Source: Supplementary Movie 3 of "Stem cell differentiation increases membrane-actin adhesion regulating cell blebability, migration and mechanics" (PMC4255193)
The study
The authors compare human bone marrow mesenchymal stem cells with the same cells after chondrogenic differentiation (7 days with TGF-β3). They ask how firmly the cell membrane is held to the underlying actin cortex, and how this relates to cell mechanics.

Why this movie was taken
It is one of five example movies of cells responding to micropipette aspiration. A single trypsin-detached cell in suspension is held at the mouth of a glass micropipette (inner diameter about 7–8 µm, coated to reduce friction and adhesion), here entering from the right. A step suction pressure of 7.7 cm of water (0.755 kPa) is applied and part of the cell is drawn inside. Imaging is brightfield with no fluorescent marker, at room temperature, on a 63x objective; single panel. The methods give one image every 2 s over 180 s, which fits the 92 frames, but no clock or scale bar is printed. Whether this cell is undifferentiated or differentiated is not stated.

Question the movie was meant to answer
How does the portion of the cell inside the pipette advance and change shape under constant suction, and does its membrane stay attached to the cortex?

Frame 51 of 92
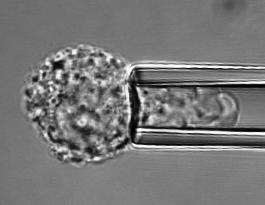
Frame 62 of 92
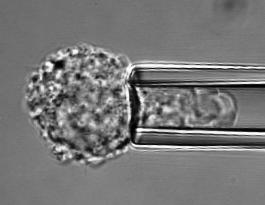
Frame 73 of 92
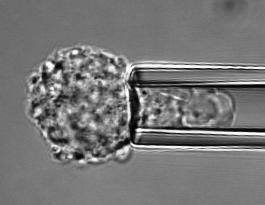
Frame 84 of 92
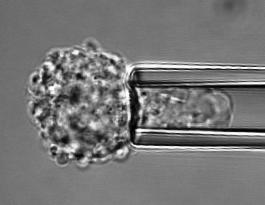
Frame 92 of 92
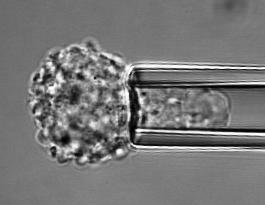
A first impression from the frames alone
The projection shortens smoothly under nominally constant suction after its bursts end. Seen: the tip is furthest in around frames 31-45, then recedes by roughly 1.5-2 µm by frame 92 (scaled from the 7-8 µm bore). Inner contours move back with it while material at the mouth stays put. Known: passive viscoelastic creep under constant load does not reverse. Inference: myosin contracts a cortex rebuilt in the projection, or suction slowly falls. The switch from jerky advance to smooth retreat suggests a different process, not the same one slowed.

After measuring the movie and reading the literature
Blebbed projection slowly retracts despite steady suction
In one stem cell sucked into a glass pipette in a series of bubbles, the sucked-in part creeps back by about 1.6-1.9 micrometres although the suction is meant to be constant, a behaviour the authors already counted in about one cell in ten.

What cannot be tested comes first. The movie has no pressure log, no inhibitor and no actin or myosin marker, so the cause of the shortening is unproven.

The shortening itself is real, in 1 of the 5 cells filmed. The projection advances as a chain of blebs, stops near frame 30, and its tip then retreats 1.57-1.85 µm by frame 92. A second detector gives a 6.4% loss over the last 60 s. Pipette corners shift at most half a pixel along the axis, against 9-11 pixels for the tip, and material at the mouth moves under 0.3 µm. None of the other four cells shortens overall, though one bleb in Movie 4 and one shell in Movie 5 recede locally.

I followed five shells left inside by earlier blebs. Up to frame 28, four of five recede and one is still; afterwards all five recede, and faster. During the tip's first jump, frames 12-17, the two shells already tracked do not recede. During its last step, frames 25-30, all five move back while the tip goes forward. So retreat of old parts begins before the tip turns, but with a lag, and it strengthens. That weakens the reader's idea of a switch when bursts end without excluding a change of strength. It also argues against falling suction as the sole cause, for one step only; a later pressure drift could add to the retreat. Forward-moving fronts inside the receding projection are visible by eye but were not measured.

The best explanation, about 65%, is ordinary bleb retraction: a rebuilt cortex shortens toward the mouth. That the shells are cortex, and that myosin pulls them, is inferred. One point counts against it: the paper found shortening more often in single-bleb cells, and this cell has many blebs.

The source paper already reports the phenomenon. It states that 8-10% of cells shorten between 120 and 180 s, plots a 'Decrease' curve with 9% and 12% of cells (Fig. 3b), and plots the change per cell in Fig. S4, linking it to bleb retraction. Fig. S6 gives only final lengths. An earlier study of the same cell type saw a peak then shortening, proposed contraction, and did not see it after cytochalasin D; a chondrocyte study reports retracting cells and retracting single blebs.

What remains is small: old shells receding while the tip takes its last step forward, in one cell with one matching shell elsewhere. It fits the known bleb cycle. The finding is ordinary and already reported.

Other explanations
1) Suction slowly falling (about 20%). For: a peristaltic pump sets the water head, no log is shown, all five shells speed up after frame 28, and tip retreat is near-constant after frame 52. Against: the tip advances 8 px while all five shells recede in frames 25-30; forward fronts inside continue later (by eye). This covers one step only, so a later pressure drift adding to retraction is not excluded.
2) Stage or pipette drift (<3%): corners move at most 0.5 px axially. Focus was not measured separately.
3) Volume loss (about 5%): body mask 11,600-12,200 px after frame 8; the mask is coarse, so this is weak.
4) Passive recoil or fluid redistribution between compartments (about 7%): a simple solid under constant load does not reverse (established); not tested.

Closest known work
Nearest: PMC4255193 (source; opened), which counts this shortening in the same assay and attributes it to bleb retraction; it does not describe shell timing.
PMC2500016 (Tan 2008; opened): hMSCs at 500-1000 Pa, peak before equilibrium, read as contraction, not seen after cytochalasin D; authors call the mechanism unclear; blebs not discussed in the passages read.
PMC4769095 (opened): chondrocytes, elongation then retraction in a small percentage, and a 'one bleb with retraction' class.
PMC4769141 (opened): repeated blebbing and cortex reformation in aspirated hMSCs; no retraction in the passages read.
PMC4632591 (opened): model of free-bleb retraction over 1-2 min.
Left as new: only that older shells move back while the tip makes its last forward step, in one cell, plus one shell in Movie 5.

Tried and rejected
My first draft said shells recede from soon after they form, at the same speed before and after the tip turns. A check went against this: 1 of 5 is still up to frame 28, two do not recede in the first jump, and 5 of 5 speed up; the claim is narrowed and its probability lowered. Edge detector on five movies also shows advance, so it is not biased to retreat. Patch-flow map failed its glass control (false -0.08 to -0.26 px/frame; tilted wall with vertical drift is the likely reason) and is not used. Far-wall registration slid along the glass for the same reason (up to 11 px) and 2D tip registration lost correlation (0.26-0.65 from frame 56); neither is used. Body area is too coarse. Interior activity declines only slightly and does not test the internal fronts. Searches: checks.

